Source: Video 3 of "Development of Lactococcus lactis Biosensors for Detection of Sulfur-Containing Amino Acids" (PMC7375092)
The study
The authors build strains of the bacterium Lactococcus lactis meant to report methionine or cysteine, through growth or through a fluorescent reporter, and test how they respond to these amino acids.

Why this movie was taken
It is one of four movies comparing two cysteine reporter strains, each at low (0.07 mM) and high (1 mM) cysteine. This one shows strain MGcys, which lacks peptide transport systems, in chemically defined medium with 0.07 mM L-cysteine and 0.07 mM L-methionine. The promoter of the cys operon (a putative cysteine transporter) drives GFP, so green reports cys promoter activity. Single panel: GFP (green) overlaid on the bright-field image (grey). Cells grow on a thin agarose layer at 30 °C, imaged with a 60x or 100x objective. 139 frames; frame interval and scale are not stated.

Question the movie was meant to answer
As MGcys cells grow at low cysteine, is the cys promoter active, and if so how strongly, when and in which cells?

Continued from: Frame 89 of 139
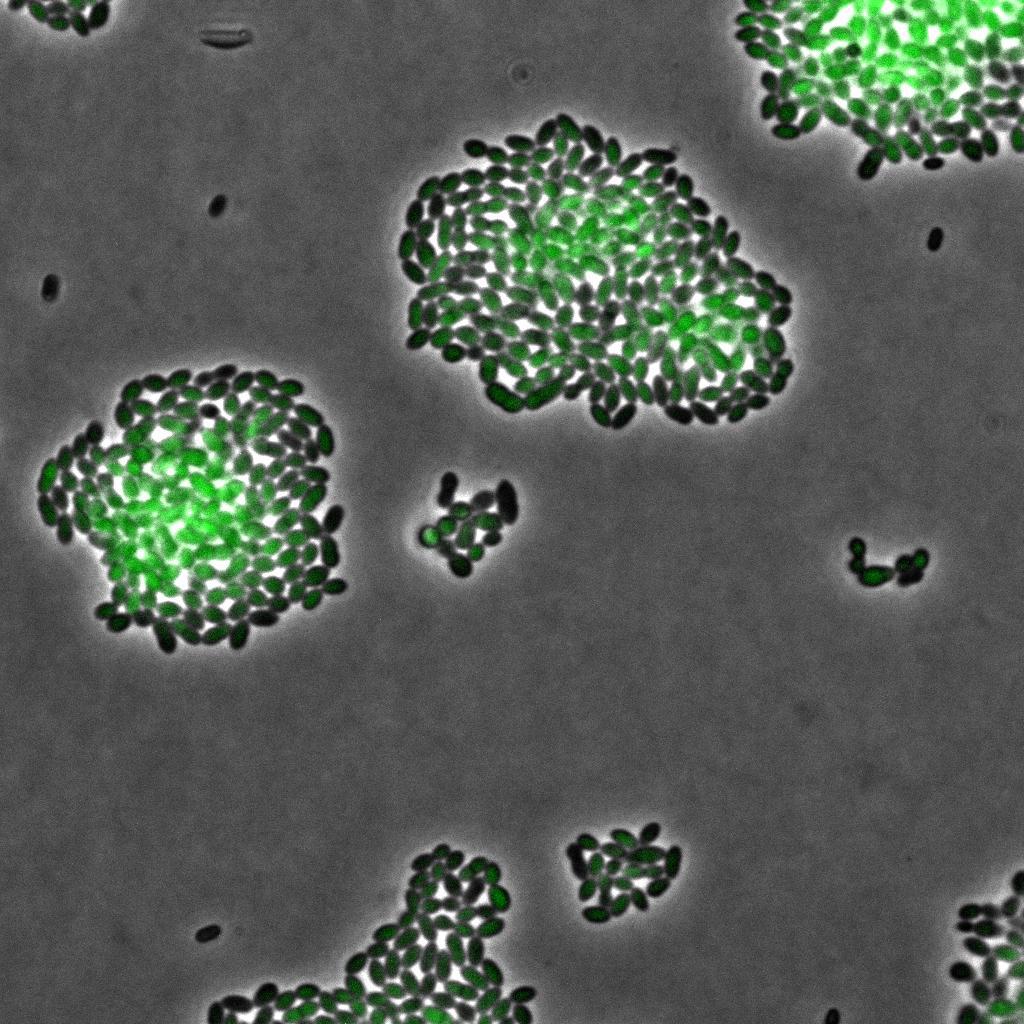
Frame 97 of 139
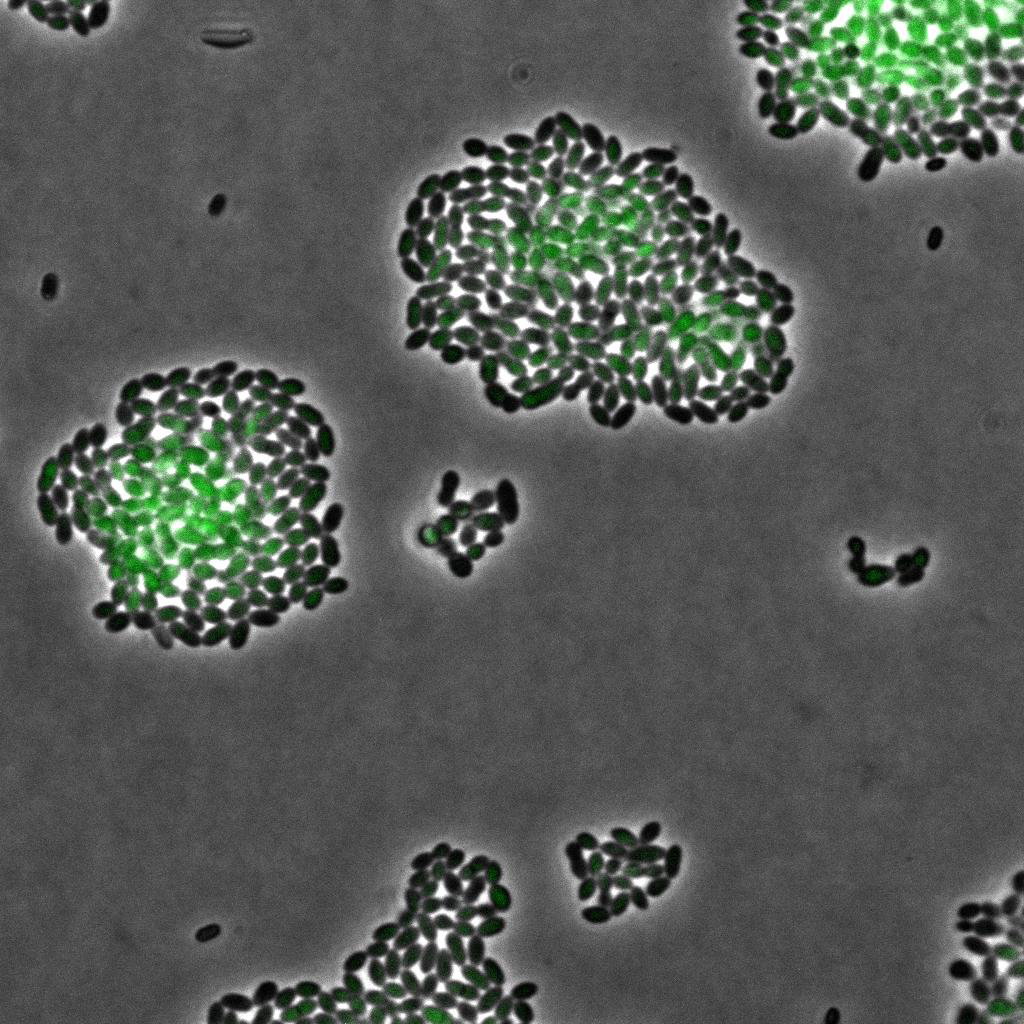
The MGcys cells keep losing cys-driven GFP without dividing, and more of them now appear to fail individually. Most cells dim gradually in centres, at rims and in the exposed small groups alike, so a shared cause such as bleaching, acidification or slow proteolysis with little resynthesis fits best. Centres still lead, at least partly because they started brighter.

Some losses are abrupt instead. At the fused colony's lower edge, one half of a wide, bilobed, GFP-positive cell shrinks, darkens and loses its fluorescence between frames 94 and 95, while the half still joined to it keeps its GFP. The septum had therefore probably sealed, leaving two daughters whose membranes can fail separately. An interior cell of that colony also becomes small and dense. These repeat the earlier collapse in the left colony. At the left colony's lower edge, a previously dense cell turns grey by frame 96, more like lysis with loss of cytoplasm. Several late-group cells also become grey and lose GFP, while the rounded pale cell keeps a weaker signal.

Starvation probably weakens energy supply and envelope upkeep, though autolysins or prophage could contribute. Falling GFP therefore mixes reporter decay with cell loss, and cannot be read as relieved cysteine demand.

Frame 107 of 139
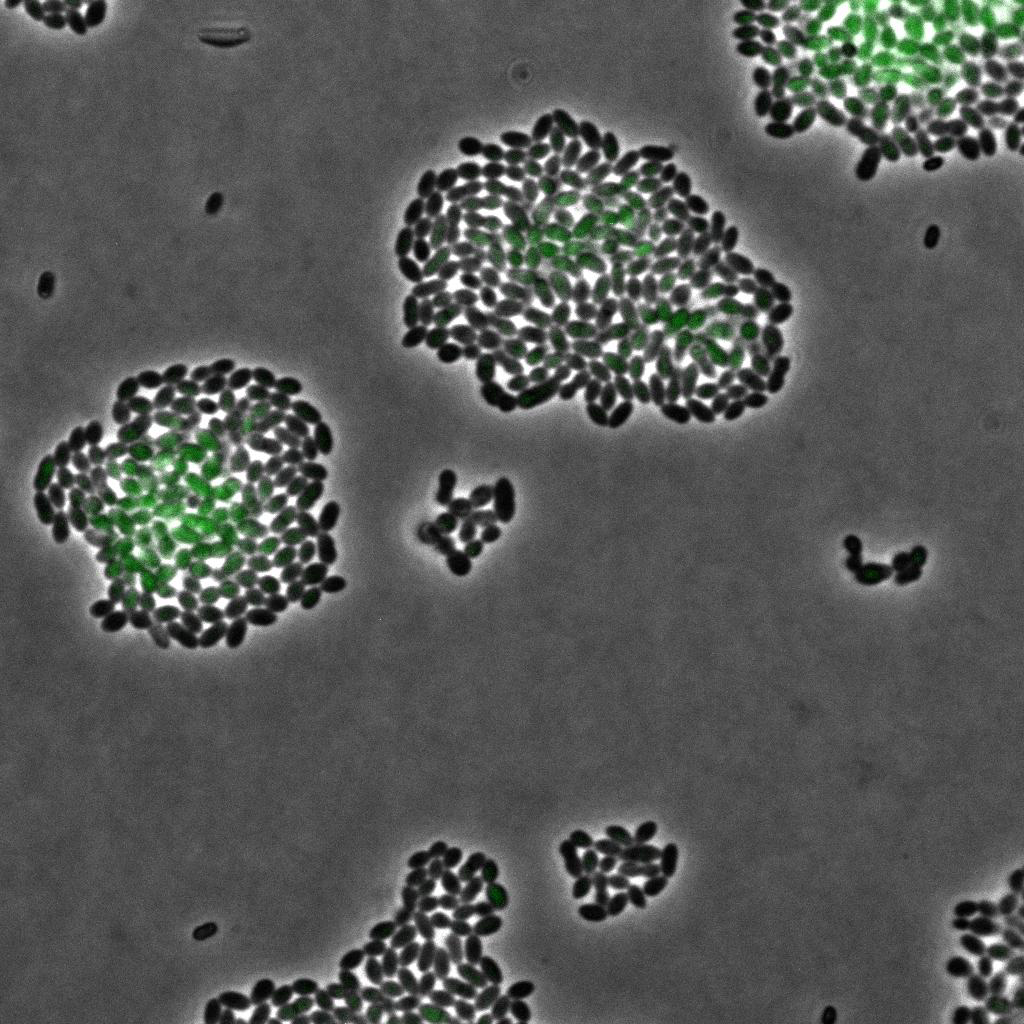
Two cells of the late group burst in quick succession, while the rest of the arrested population keeps dimming without dividing. The rounded pale cell holds its shape and GFP through frame 100, then at frame 101 is a crumpled grey remnant with no signal. The GFP-positive cell lying against the wide cell stays whole through frame 102 and by 103 is likewise a shapeless grey remnant. So abrupt a loss fits membrane rupture spilling the cytoplasm, unlike gradual reporter decay. My frame 59 idea of wall failure may still hold for the pale cell: a weakened wall would let it round up, while its membrane kept GFP inside for some forty frames. The second cell was neither rounded nor pale beforehand, so that warning stage is not required. Starvation or autolysin activity could have tipped both over.

Elsewhere cys-driven GFP fades smoothly. Colony centres keep a reduced signal, the small lower group falls almost to background, and the right-hand chain's wide cell weakens. One wide cell on the lower colony's edge still outshines its neighbours, so the loss is not uniform. In the fused colony's bright right-hand part, a cell now looks like a pale ring, possibly another lysing cell.

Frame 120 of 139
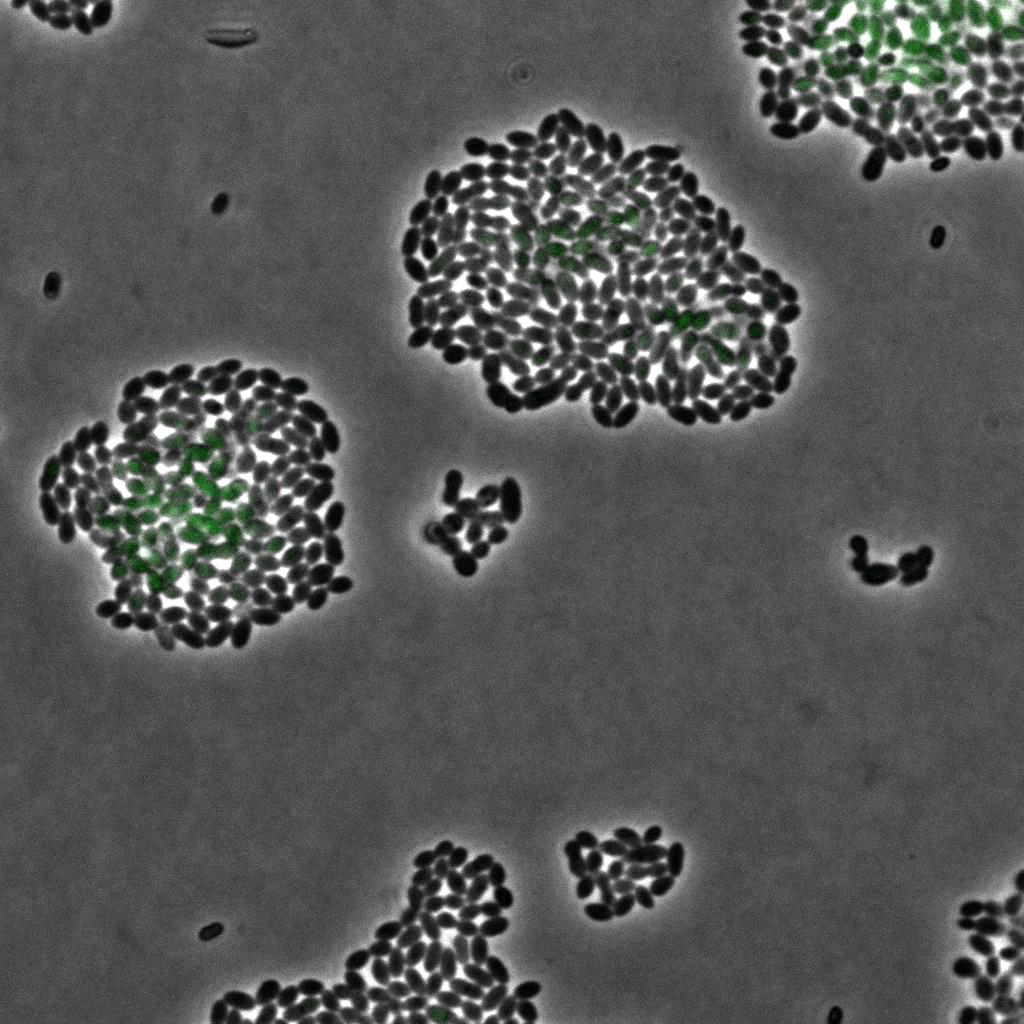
The arrested MGcys population keeps losing cys-driven GFP, now close to background except in colony centres. The fade is gradual and shared, with cells in place and no clear divisions, so bleaching, acidification or slow proteolysis without enough resynthesis remains the likely cause. The reporter now mostly records which cells made the most GFP earlier, not current promoter activity.

The wide cell that outshone its neighbours on the lower colony's edge fails abruptly: it keeps its GFP through frame 116, then by frame 118 is dense, dark and seemingly smaller. This repeats the earlier collapses and suggests sudden membrane failure, with leakage or acid quenching of GFP. Strong output therefore did not protect it; wide old cells may be vulnerable, though examples are few. The right-hand chain's wide cell also goes dark, and several cells in the left colony's centre look greyer, perhaps leaking cytoplasm.

The late group's burst remnant stays grey, and the singles remain inert.

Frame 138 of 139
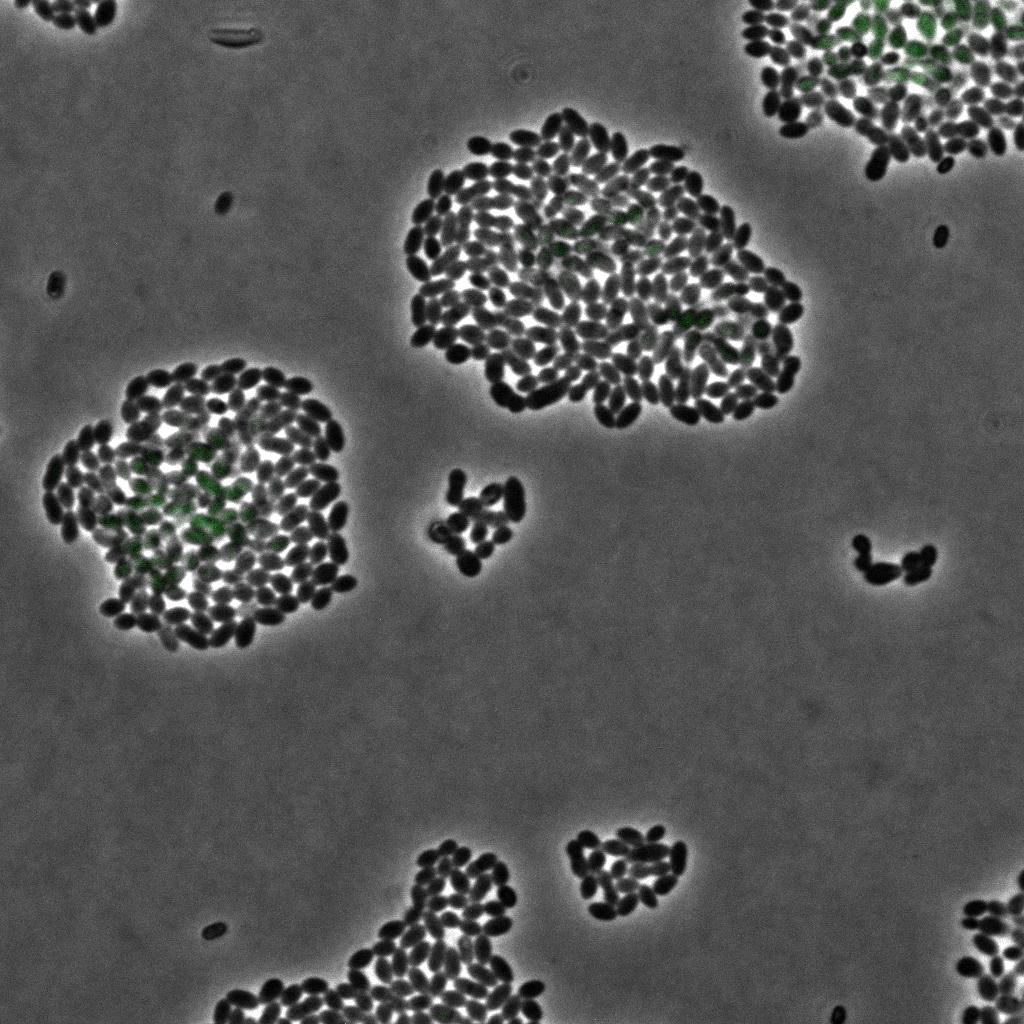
The MGcys population ends the movie arrested, with its cys-driven GFP still slowly fading and no sign of a second induction. The fused colonies keep only faint traces, the left and upper-right centres dim further, and exposed groups show none, while neighbours hold their places without clear divisions. Most cells still look dense, but density alone cannot show whether they are viable. In the late group, the burst remnant and a grey cell near the wide one keep dark rims around pale interiors, consistent with emptied wall sacs, although a slight focus change may sharpen them.

Across the movie, cys promoter output stayed below the display floor through rapid growth, appeared as growth slowed, led in crowded interiors, then reached most but not all cells. That would fit induction by falling cysteine, but it is not specific to it. In the companion movie listed as the same strain at 1 mM cysteine, GFP is already visible during growth, surges as growth slows and later fades too. The two displays are scaled differently, so their strengths cannot be compared. Methionine, equally scarce in both, acid or general starvation could therefore drive part of the rise. The late fade probably reflects reporter loss without resynthesis, not restored cysteine.

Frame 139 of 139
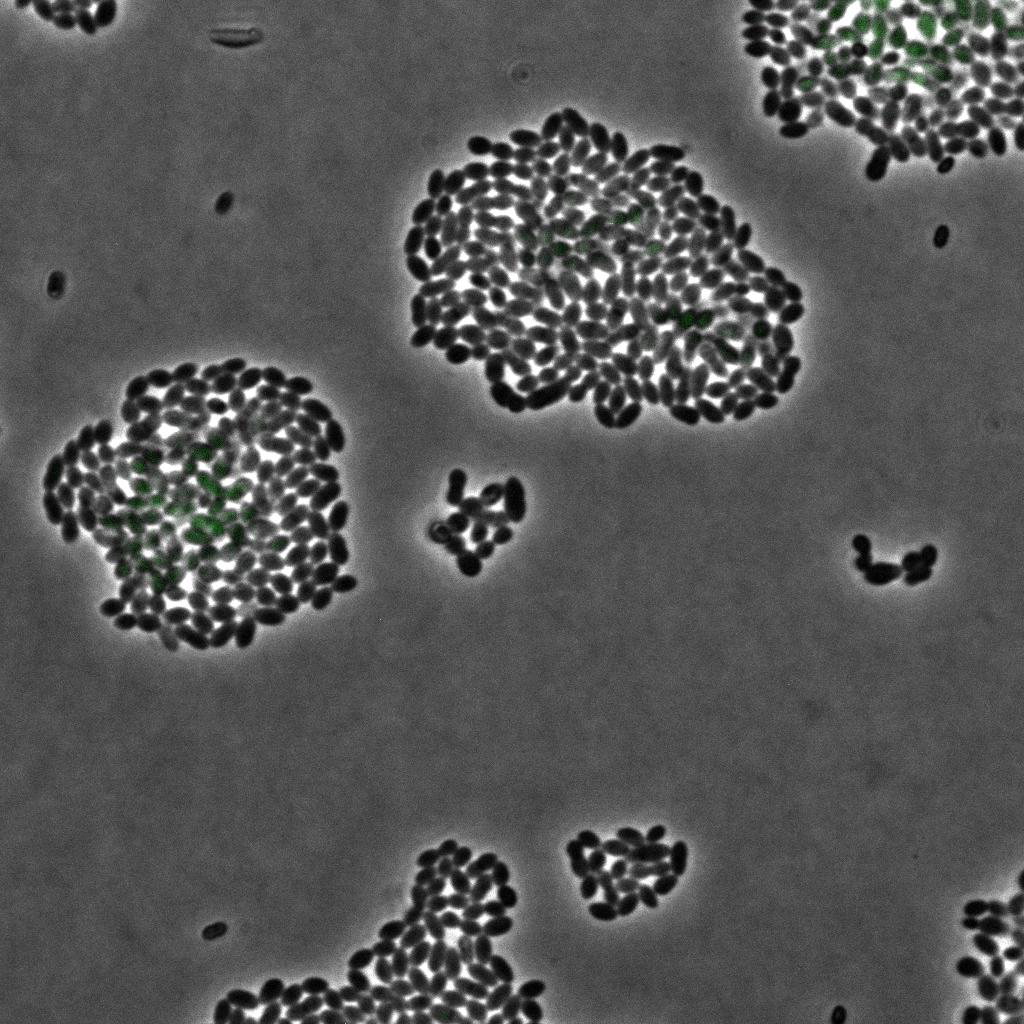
The MGcys population does not visibly change in this last step: cells keep their places, none divides or collapses, and residual cys-driven GFP stays confined to the centres of the left, fused and upper-right colonies, with any difference no larger than frame-to-frame flicker. One frame is too short to show the slow fade, so this neither adds to nor weakens the case for reporter loss without resynthesis.

The late group's burst remnant and the grey cell near the wide one keep their dark rims and pale interiors. That slightly favours emptied wall sacs over a passing focus change, and suggests the peptidoglycan shell outlasts the cytoplasm it enclosed.

Whether the dense, arrested cells are dead or merely starved remains open, since the movie ends without fresh cysteine being supplied; regrowth after adding it would separate the two.

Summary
MGcys cells cannot import peptides, so they must build protein from free amino acids, including scarce cysteine and methionine. The cys promoter reports demand for a putative cysteine transporter. Frames 1–6 show a different field, so the main story starts at frame 7. There, founders leave lag unevenly, some by frame 27 and others by about frame 45. They grow rapidly to about frame 56 as folded chains become mostly single-layer microcolonies, and growth then begins to slow. GFP first clears the display floor at frame 59, in the crowded interiors of two colonies. Between 59 and 63 growth brakes sharply and GFP rises. By 66 it reaches most of the population, including small exposed groups, which suggests a shortage or acid spreading through the shared agarose. GFP peaks around 76–77 in near-arrested cells in every group, then fades to traces by 139. Reporter loss without enough resynthesis, through bleaching, acidification or proteolysis, is the likely cause. Some cells collapse or lyse from about frame 83 onward.

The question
The movie answers this partly. Cys promoter output is visible, but not during rapid growth (frame 51). It appears at frames 59–63 as growth slows, spreads by 66, and peaks around 76–77. It is strongest in colony centres, weaker at rims and in small groups, nearly absent in some cells beside glowing neighbours, and absent in the inert singles. Absolute strength cannot be read: the display floor hides weak early output, overlapping cells add light, some bright pixels saturate, and GFP maturation delays the signal. The timing does not single out cysteine. In the companion movie listed as MGcys at 1 mM cysteine, GFP is visible during growth, surges as growth slows and later fades too, though its display is scaled differently. Falling cysteine may still contribute here, but methionine, equally low in both, acid or general starvation could drive the same rise. The fade does not show that the promoter switched off. Matched display settings and a movie with extra methionine would separate these causes.

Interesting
Wide founders leaving lag put out narrower daughters that multiply first (frames 33–51). New wall may be made in a narrow mid-cell zone while old wall is barely remodelled. I am fairly sure of the pattern, less of the cause; pulse labelling with fluorescent D-amino acids would test it.

Neighbouring cells respond differently: in the late group, a wide cell never gets beyond a trace of GFP, about a tenth of that in its pale groupmate (frames 66–89). It may hold more sulfur, lack energy, or be dead. The difference is clear, the reason is not. A constitutive second reporter and a viability dye would separate these options.

Arrested cells fail in different ways. Some turn small and dark abruptly (frames 83, 95 and 117), and at 95 only one half of a bilobed cell fails while its joined sister stays fluorescent. Two late-group cells burst instead, at 101 and 103; the first had been rounded and pale, with GFP, for some forty frames. This suggests membrane failure in some and a weakened wall in others. I am moderately sure; membrane-integrity dyes, and autolysin (AcmA) or prophage deletion strains, would test it.

